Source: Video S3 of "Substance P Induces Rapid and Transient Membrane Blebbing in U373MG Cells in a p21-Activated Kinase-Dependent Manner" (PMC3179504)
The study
The authors add substance P (SP), a neuropeptide, to cultured human cells carrying its receptor, the full-length neurokinin 1 receptor (NK1R). They compare U373MG astrocytoma cells, which have the receptor naturally, with HEK293 cells made to express it (HEK293-NK1R), and ask how cell shape and the cytoskeleton respond and which signals are involved.

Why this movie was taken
It films live HEK293-NK1R cells with SP (100 nM) added to the well during time-lapse imaging on a spinning disk confocal microscope. The cells express tubulin-GFP (green) and actin-RFP (red), delivered by baculovirus. Four panels, apparently: top left, transmitted light (DIC); top right, tubulin-GFP, with the clock; bottom right, actin-RFP; bottom left, green and red merged. The clock runs from 00:00 to 12:12, taken to be min:s, over 49 frames (about 15 s apart). The moment SP is added is not marked in the frames shown, and no scale bar is visible in them.

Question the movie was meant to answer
Does the shape of these cells change after SP, when and how, and where are tubulin and actin as time passes?

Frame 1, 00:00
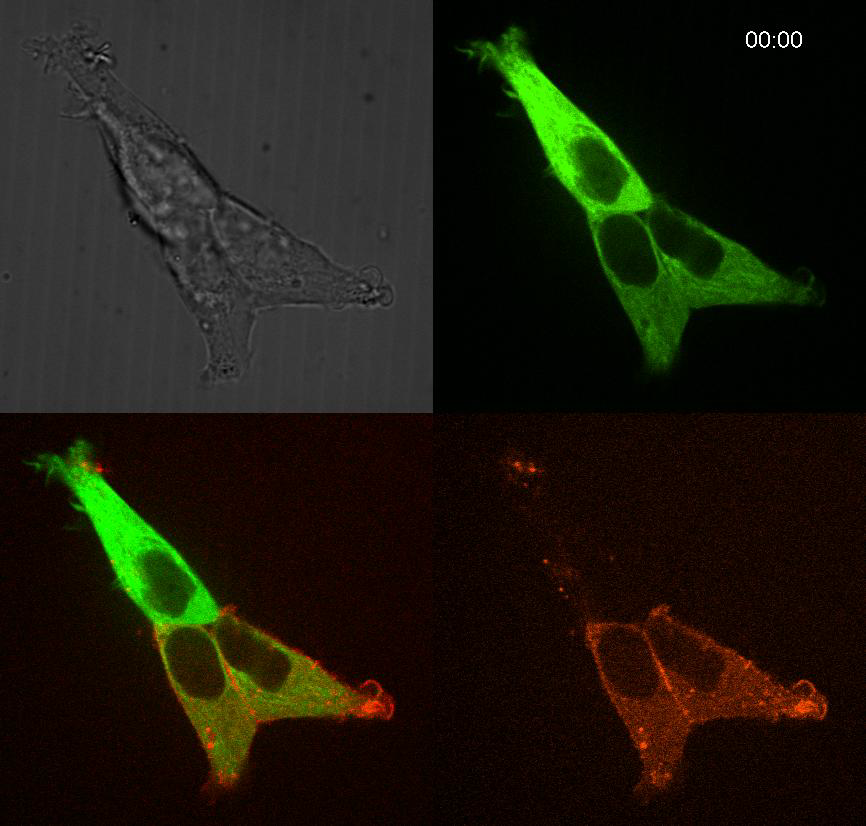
Three HEK293-NK1R cells adhere to the substrate and to one another, each stretched into a tapering arm that points away from the shared contact. Their shape reflects a balance: microtubules support the elongated arms and carry traffic, while cortical actin lies beneath the membrane, where myosin can tension it, and drives protrusion at free edges. Tubulin-GFP fills the cytoplasm with a faintly fibrous texture, probably microtubules over a haze of unpolymerised tubulin, and is largely excluded from the three nuclei, two oval and one slightly waisted. Actin-RFP lines the cortex and the contact between the two lower cells, and concentrates in the curled, ruffle-like tip of one of them, so actin is probably already remodelling there. The upper cell has abundant tubulin-GFP but little actin-RFP beyond scattered puncta; since baculovirus delivery varies between cells, this probably means low reporter expression rather than a lack of actin.

The experiment asks what NK1R activation does to this balance. In other work, NK1R signals through Gq and calcium, among other G proteins, and such receptors can engage Rho and ROCK to raise myosin contractility. For now the cells are spread, with smooth flanks, ruffled or spiky ends and no obvious rounded blebs, consistent with a resting state, although the time of SP addition is unmarked.

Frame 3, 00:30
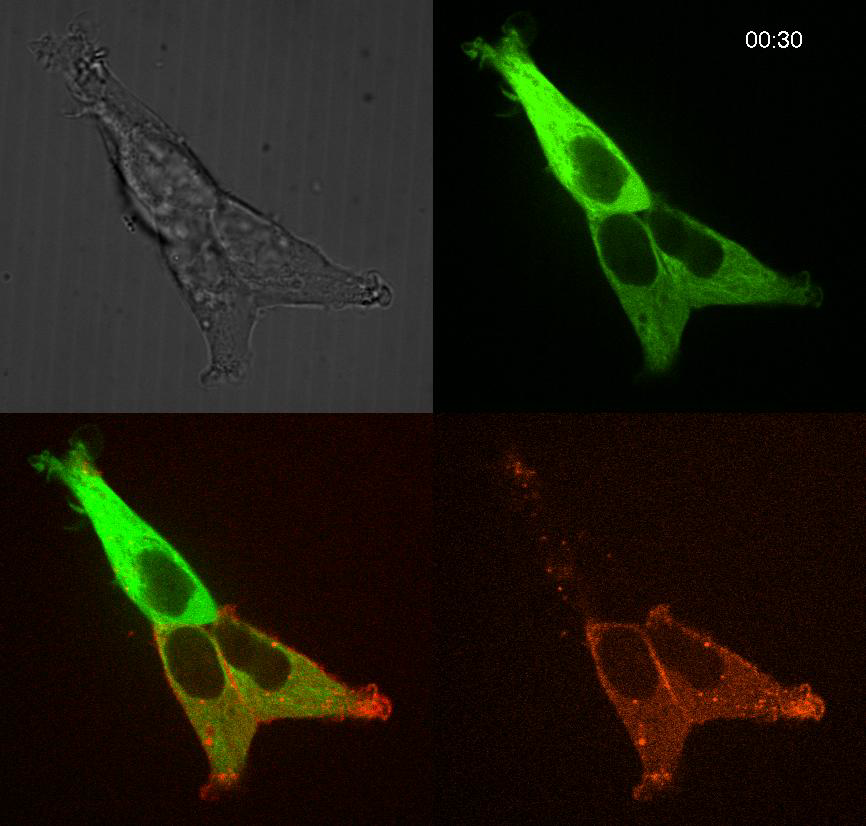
The cells keep their spread, tapered form, and remodelling is confined to the free ends of their arms. At the tip of the upper cell, a thin, rounded protrusion emerges by 00:30, faintly filled and outlined by tubulin-GFP. Its dimness suggests that soluble tubulin has entered with cytosol, not that microtubules have grown into it. It could be a first bleb, where pressure pushes membrane off a weakened or detached cortex, or a curled ruffle driven by actin polymerisation; this cell's actin-RFP is too weak to decide. In the lower cell with the ruffled tip, the actin-rich loop folds into a tighter tangle, as ruffles do when their actin turns over within seconds.

More actin-RFP puncta appear in this arm and in the upper cell, perhaps moving vesicles or actin patches, though a small focus shift could also reveal them. The cell contact and the tubulin-filled arms hold, so there is no sign yet of whole-cell contraction, and a single protrusion cannot be attributed to SP.

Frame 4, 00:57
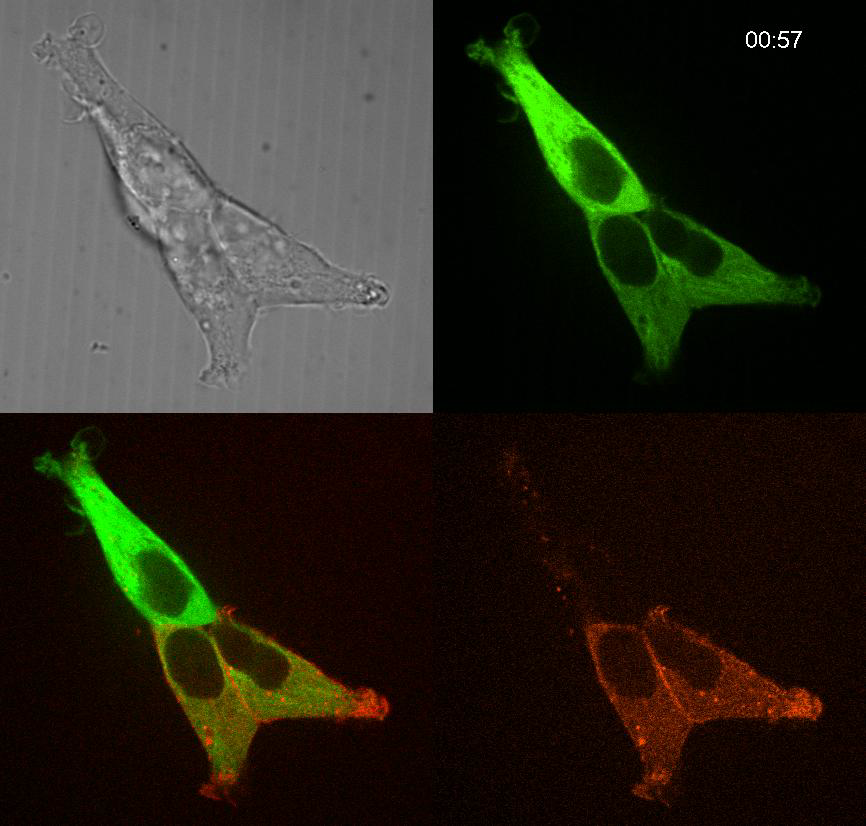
The cells still hold their spread shape and shared contact, and actin-driven remodelling stays at the free ends. The upper cell's round protrusion has persisted for about half a minute and now has a crisp, smooth outline in transmitted light. Its tubulin-GFP is stronger along the rim than inside, which weakens my earlier idea of a bleb filled with cytosol: a bleb should fill fairly evenly, whereas a thin membrane sheet curling back on itself would show a bright edge. A bleb remains possible.

In the lower cell with the ruffled tip, the actin-RFP loop closes into a more compact cap, probably as the ruffle folds back and its filaments are reorganised. Tubulin-GFP still fills the arms, and the nuclei keep their shape, so microtubules show no large-scale rearrangement and the cell bodies no contraction.

SP probably reached the cells in this interval. The clock advances 27 s instead of the usual 15 s or so, transmitted light roughly doubles and a loose particle appears, as if the well had been opened and fluid added. In companion recordings from the same study, the lighting also jumps around the labelled SP addition in some panels. The ruffling and the round protrusion began before this pause, so they are likely baseline activity rather than a response.

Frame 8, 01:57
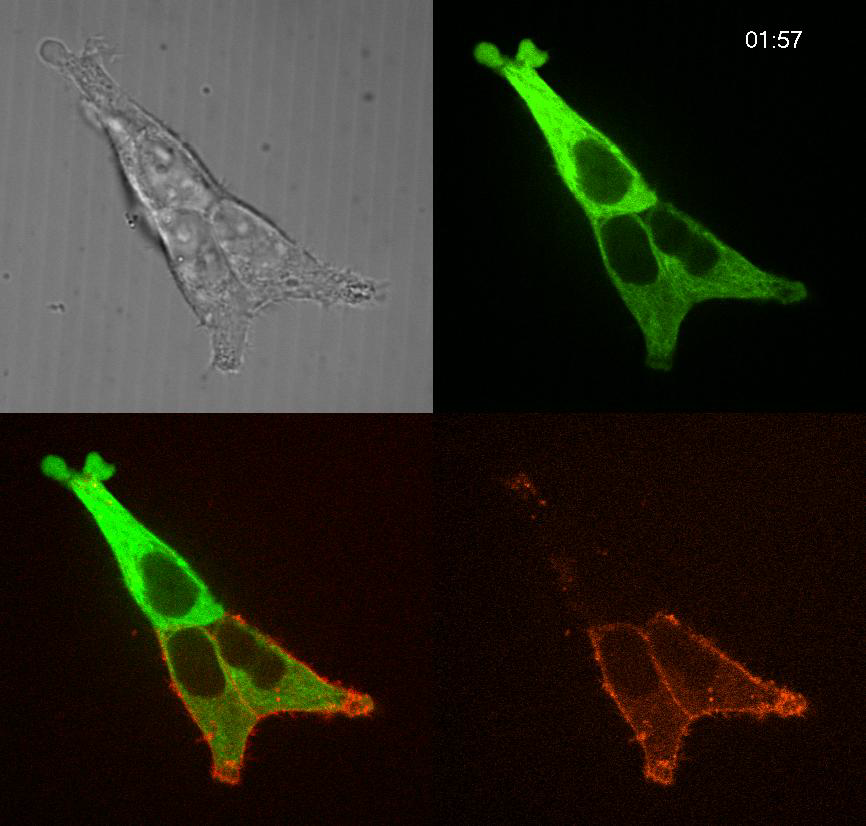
The cells have begun to change as a group: actin gathers at the cortex, the arms start to draw in and the upper cell forms a bleb-like swelling. In the two lower cells, actin-RFP fades from the cytoplasm by about a quarter and sharpens into a beaded, spiky rim, starting by 01:12 and nearly complete by 01:27. Tubulin-GFP in the same cytoplasm keeps its level and sharpness, so neither a focus shift nor general dimming explains it; filament assembly or recruitment beneath the membrane is likely. Both cells' arm tips become compact and retract slightly, as expected if myosin tension is rising.

In the upper cell, the rimmed loop collapses into a tubulin-filled lobe that keeps a ragged fringe, and the thin side fringes withdraw, so the loop was probably a ruffle. A neighbouring lobe instead rounds up with a smooth outline and even tubulin, which fits cytosol pushed into a bleb. Tubulin still fills the arms and the contacts hold, so microtubules have not visibly collapsed. The change starts within about 15 to 42 s of the probable SP addition and is shared by all three cells, which suggests a common stimulus. SP acting through ROCK is plausible, since ROCK inhibition blocks SP-induced blebbing in these cells (PMC3443220), but this movie does not test it.

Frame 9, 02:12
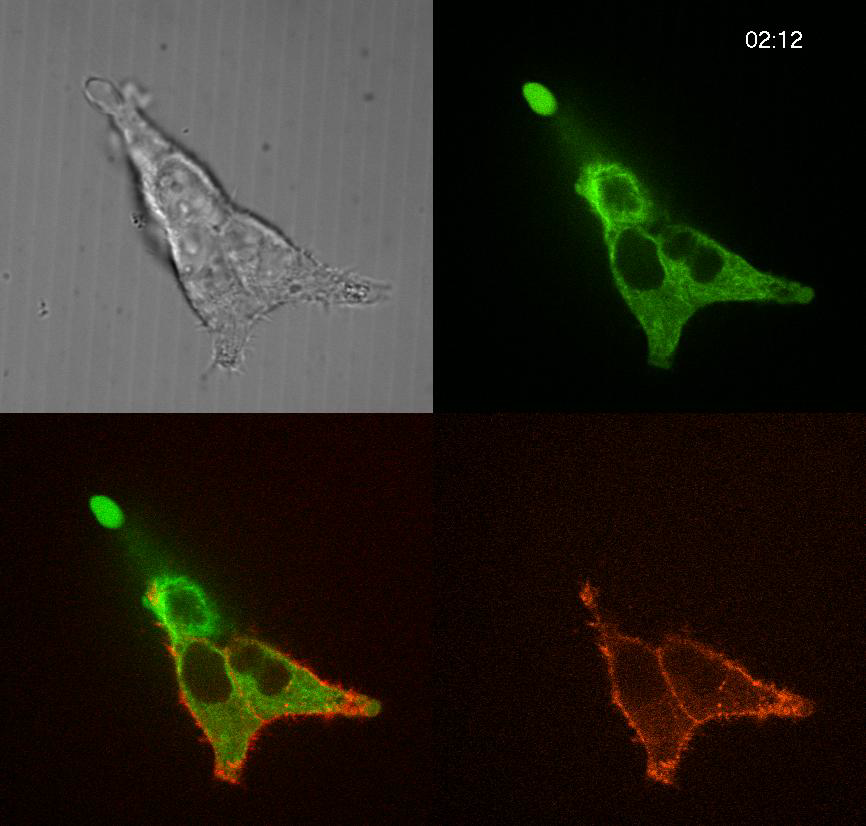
The upper cell's arm has lost its grip on the substrate and recoiled, dragging its tip well back toward the cell body within 15 s. The arm was therefore under tension, consistent with myosin contractility outpulling adhesion. The neighbours' bodies shift slightly away from the lost anchor, as if they had been pulled through the shared contact.

Transmitted light still shows a continuous arm, so its dim tubulin-GFP probably means it has lifted out of the confocal plane, not that microtubules have dissolved; the tip bleb is not severed. Fibrous tubulin around the nucleus also argues against wholesale depolymerisation. An actin-RFP patch now marks this cell's flank near the nucleus, perhaps cortex gathered during retraction.

The two lower cells stay anchored, with spikier actin-rich margins that may include retraction fibres. One arm ends in a smooth, tubulin-filled swelling with little actin, a probable bleb. Contraction now looks stronger, but its link to SP remains inferred.

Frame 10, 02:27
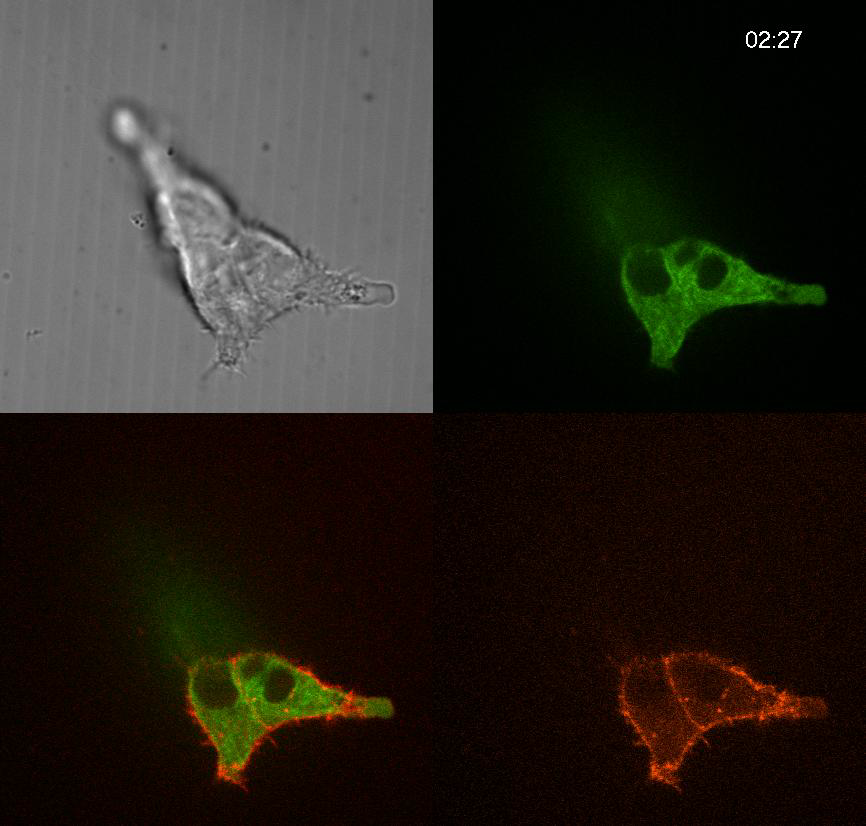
The upper cell has now peeled off the substrate along almost its whole length and is held mainly by its neighbours. Its tubulin-GFP drops to a diffuse haze and its flank actin patch disappears, yet transmitted light still shows the cell, with a blurred tip drawn further inward. Because the two lower cells stay sharp, this is local lifting out of the confocal plane, not focus drift or microtubule loss, and it supports my earlier reading of the dim arm.

The anchored bodies respond as the load at the contact changes: their upper edges round and draw inward, and their nuclei show much smaller outlines than at 01:57. The nucleus that was waisted from the start, and nearly divided by tubulin 15 s ago, now appears as two separate profiles. The bodies are probably thickening and raising the nuclei, so the plane cuts only their lower parts; true folding at the waist would look similar.

In one lower cell, the arm-tip swelling lengthens into a smooth, blunt cylinder filled with even tubulin-GFP and weak, diffuse actin-RFP without a bright rim. Dense actin remains at its base. This fits pressure-driven blebbing beyond the contractile cortex, rather than actin-driven extension. Thin actin spikes at the other arm's tip are probably retraction fibres.

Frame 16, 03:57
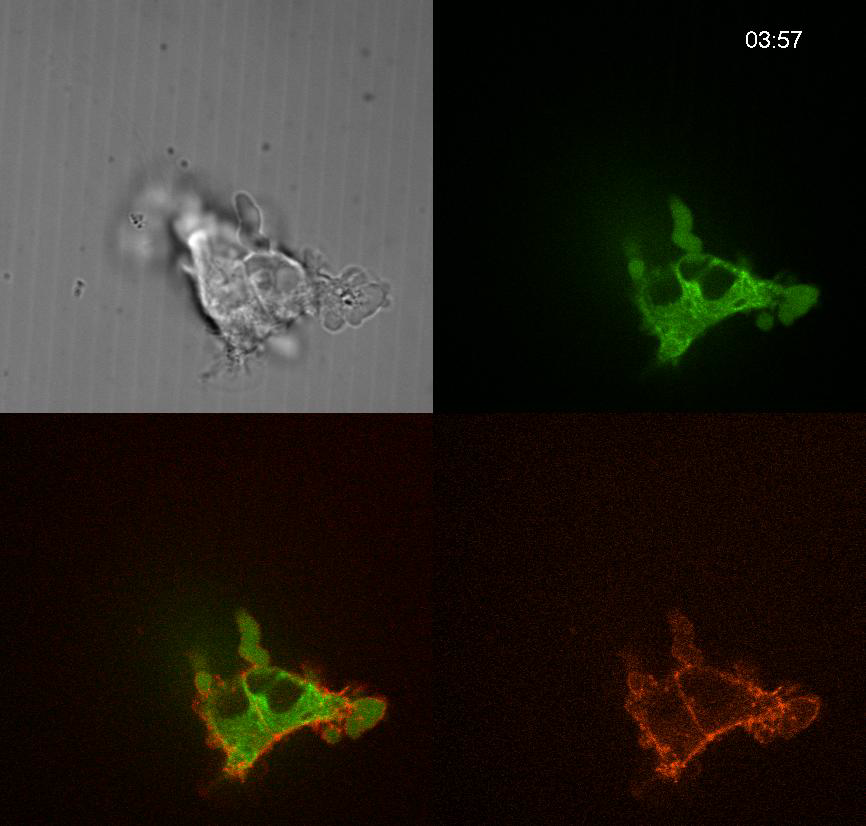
The cells have moved from local blebbing to blebbing at several sites, as contraction keeps raising pressure and cytosol escapes wherever the membrane–cortex link gives way. The arm-tip cylinder balloons by 02:42 and gains side lobes by about 03:12. From 02:57 a new bleb emerges at the upper margin, near the contact between the two lower cells, and by 03:27 has extended into a constricted chain, probably through successive rounds of expansion. The neighbouring margin sprouts smaller blebs. Expansion takes tens of seconds, yet the large blebs persist without retracting. A flatter process starts in parallel: from about 03:30 a very faint, thin sheet with weak actin-RFP creeps out beyond the lower arm's tip.

Tubulin-GFP fills the blebs evenly but stays fibrous in the cell bodies and brightens around the nuclei, so microtubules probably become compacted there while mainly soluble tubulin flows outward. Actin-RFP, at first diffuse in the arm-tip bleb, now outlines it, suggesting cortex reassembly. A sharp actin band also spans the concave edge between the anchored arms, plausibly a tensioned cable. The detached upper cell shortens further and carries blurred, bleb-like lobes above the focal plane.

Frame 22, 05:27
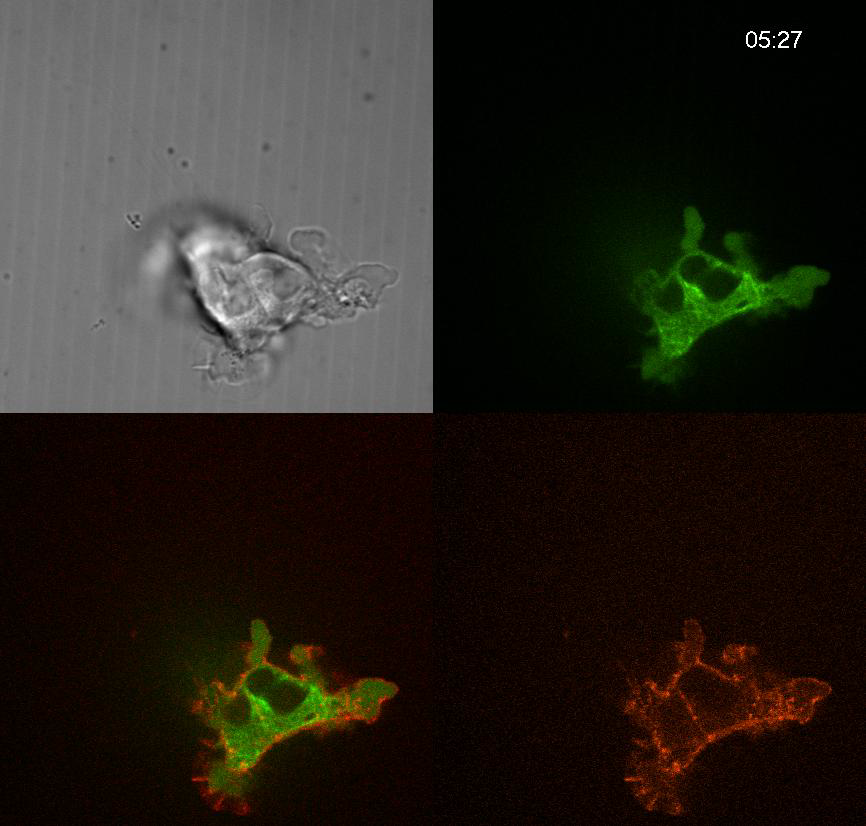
The two anchored cells begin to protrude again, and their blebs give way to flatter, actin-edged extensions. At the lower arm tip, the thin sheet that was already creeping out gains a bright actin spike at one corner by 04:12 and then an actin-rich front. By 05:27 actin-RFP forms radial ribs at its edge, with dim, even tubulin-GFP following behind. Actin polymerisation is therefore probably pushing the membrane, with soluble tubulin entering as cytosol, although a bleb flattening over old retraction fibres could look similar.

The other arm's rounded lobes persist until about 04:42, then merge or are replaced by one angular extension edged with actin. A further protrusion rises from the upper margin and gains an actin-rich, curled end by 05:12, while the older chain-like bleb narrows and shortens. That bleb has lasted about two and a half minutes and is still not fully retracted. Blebs more typically draw back over 1–2 min (PMC4632591), and SP-induced protrusions in HEK293 cells are reported to be large and long-lasting (PMC3443220).

Fibrous tubulin remains around the nuclei, and the actin cable and cell contact hold, so contraction probably continues alongside renewed protrusion. A Rac-like signal could drive this, but it is untested here. The detached upper cell compacts further.

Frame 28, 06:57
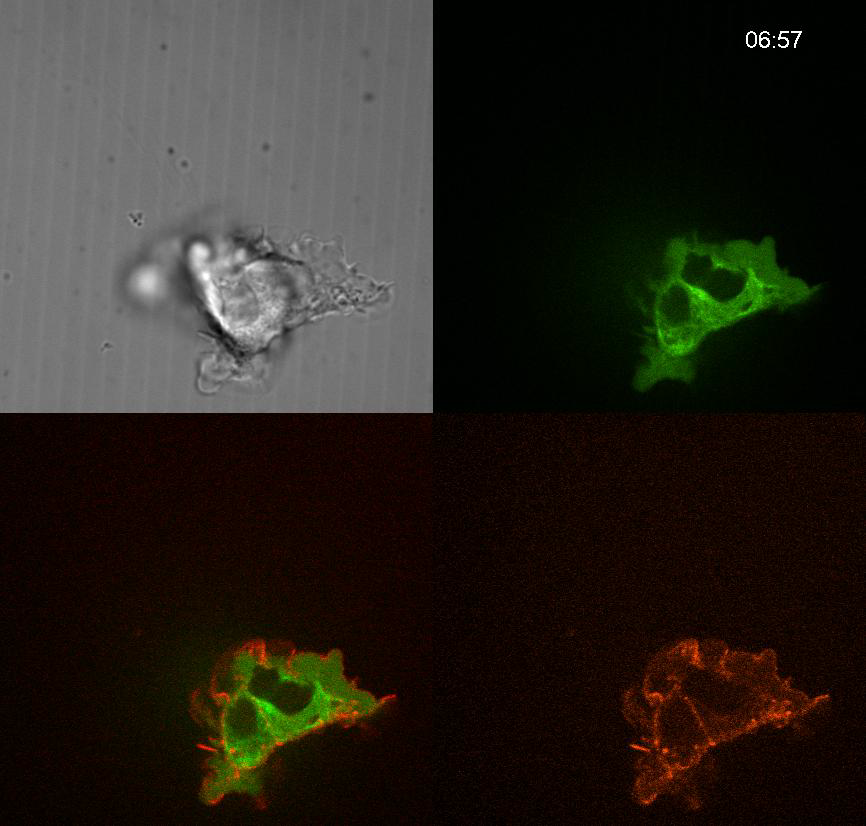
The two anchored cells keep reshaping their margins, and separate protrusions are joining into broader ones. Between 05:42 and 06:12, the curled protrusion on the upper margin widens and merges with the base of the neighbouring arm, forming a lobed extension edged by actin-RFP and filled evenly with tubulin-GFP. Actin-driven spreading probably predominates here, though fused blebs could look similar. Meanwhile, the arm's rounded end narrows to an actin-rich spike, and the older upper bleb shrinks toward the body. Actin-rich lobes with little tubulin-GFP spread along the opposite margin, consistent with thin ruffles.

At the lower arm, the ribbed sheet gives way by 06:42 to a rounded, tubulin-filled lobe, probably renewed blebbing; blebs and sheets therefore alternate rather than follow a one-way switch. The concave actin cable becomes fainter and beaded, perhaps through disassembly or lower tension, although bleaching could contribute.

Fibrous tubulin still rings the nuclei. Above the focal plane, the detached cell displays a large rounded lobe that moves inward, probably a bleb.

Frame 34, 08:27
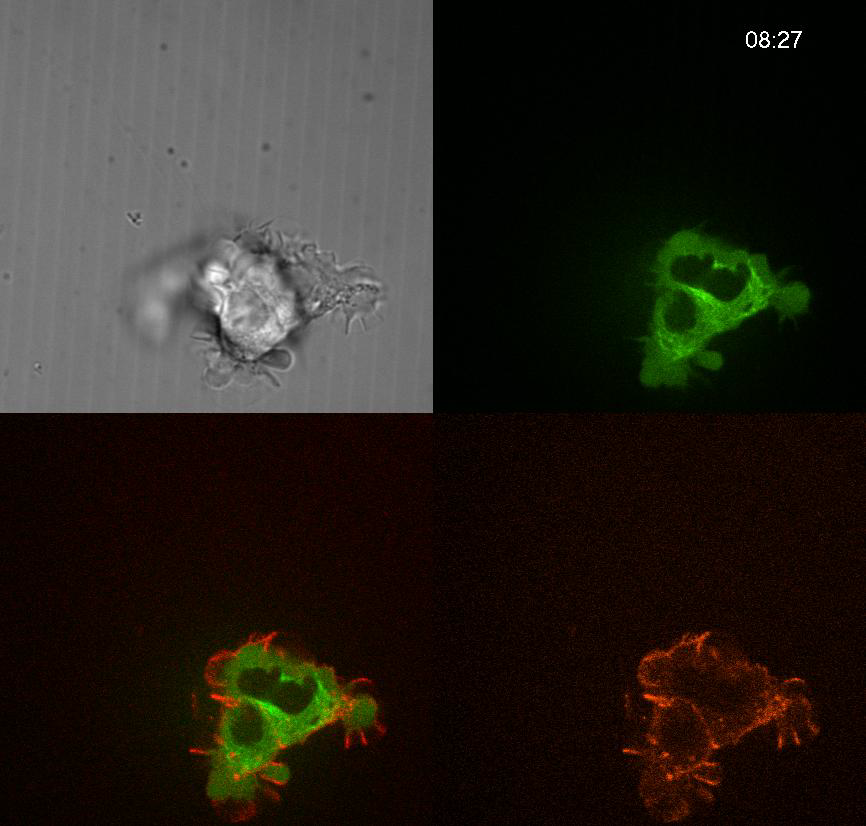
The anchored cells now bleb and form actin spikes at the same margins, so pressure-driven and actin-driven shape changes coexist. The narrow arm tip swells from about 07:27 into a round knob joined by a neck. Tubulin-GFP fills it evenly by 08:12, suggesting that cytosol, rather than microtubules, has entered. Straight spikes rich in actin-RFP now radiate from the knob. They could be retraction fibres left as a thin sheet draws back, or filopodia pushed out by bundled actin.

Along the lower arm, similar spikes multiply from about 07:27, some where no broad sheet had been, which favours filopodia for at least those. Between them, a smooth, tubulin-filled bleb appears within 15 s, by 08:27, so the cells probably still contract strongly enough to drive blebbing.

Tubulin-GFP also fills a rounded lobe on the upper margin where actin-rich lobes had spread, while fibrous tubulin stays in the bodies. The concave actin edge grows less continuous, but the contact holds. The detached cell's blurred lobe divides into two and shifts, so its surface is still reshaping.

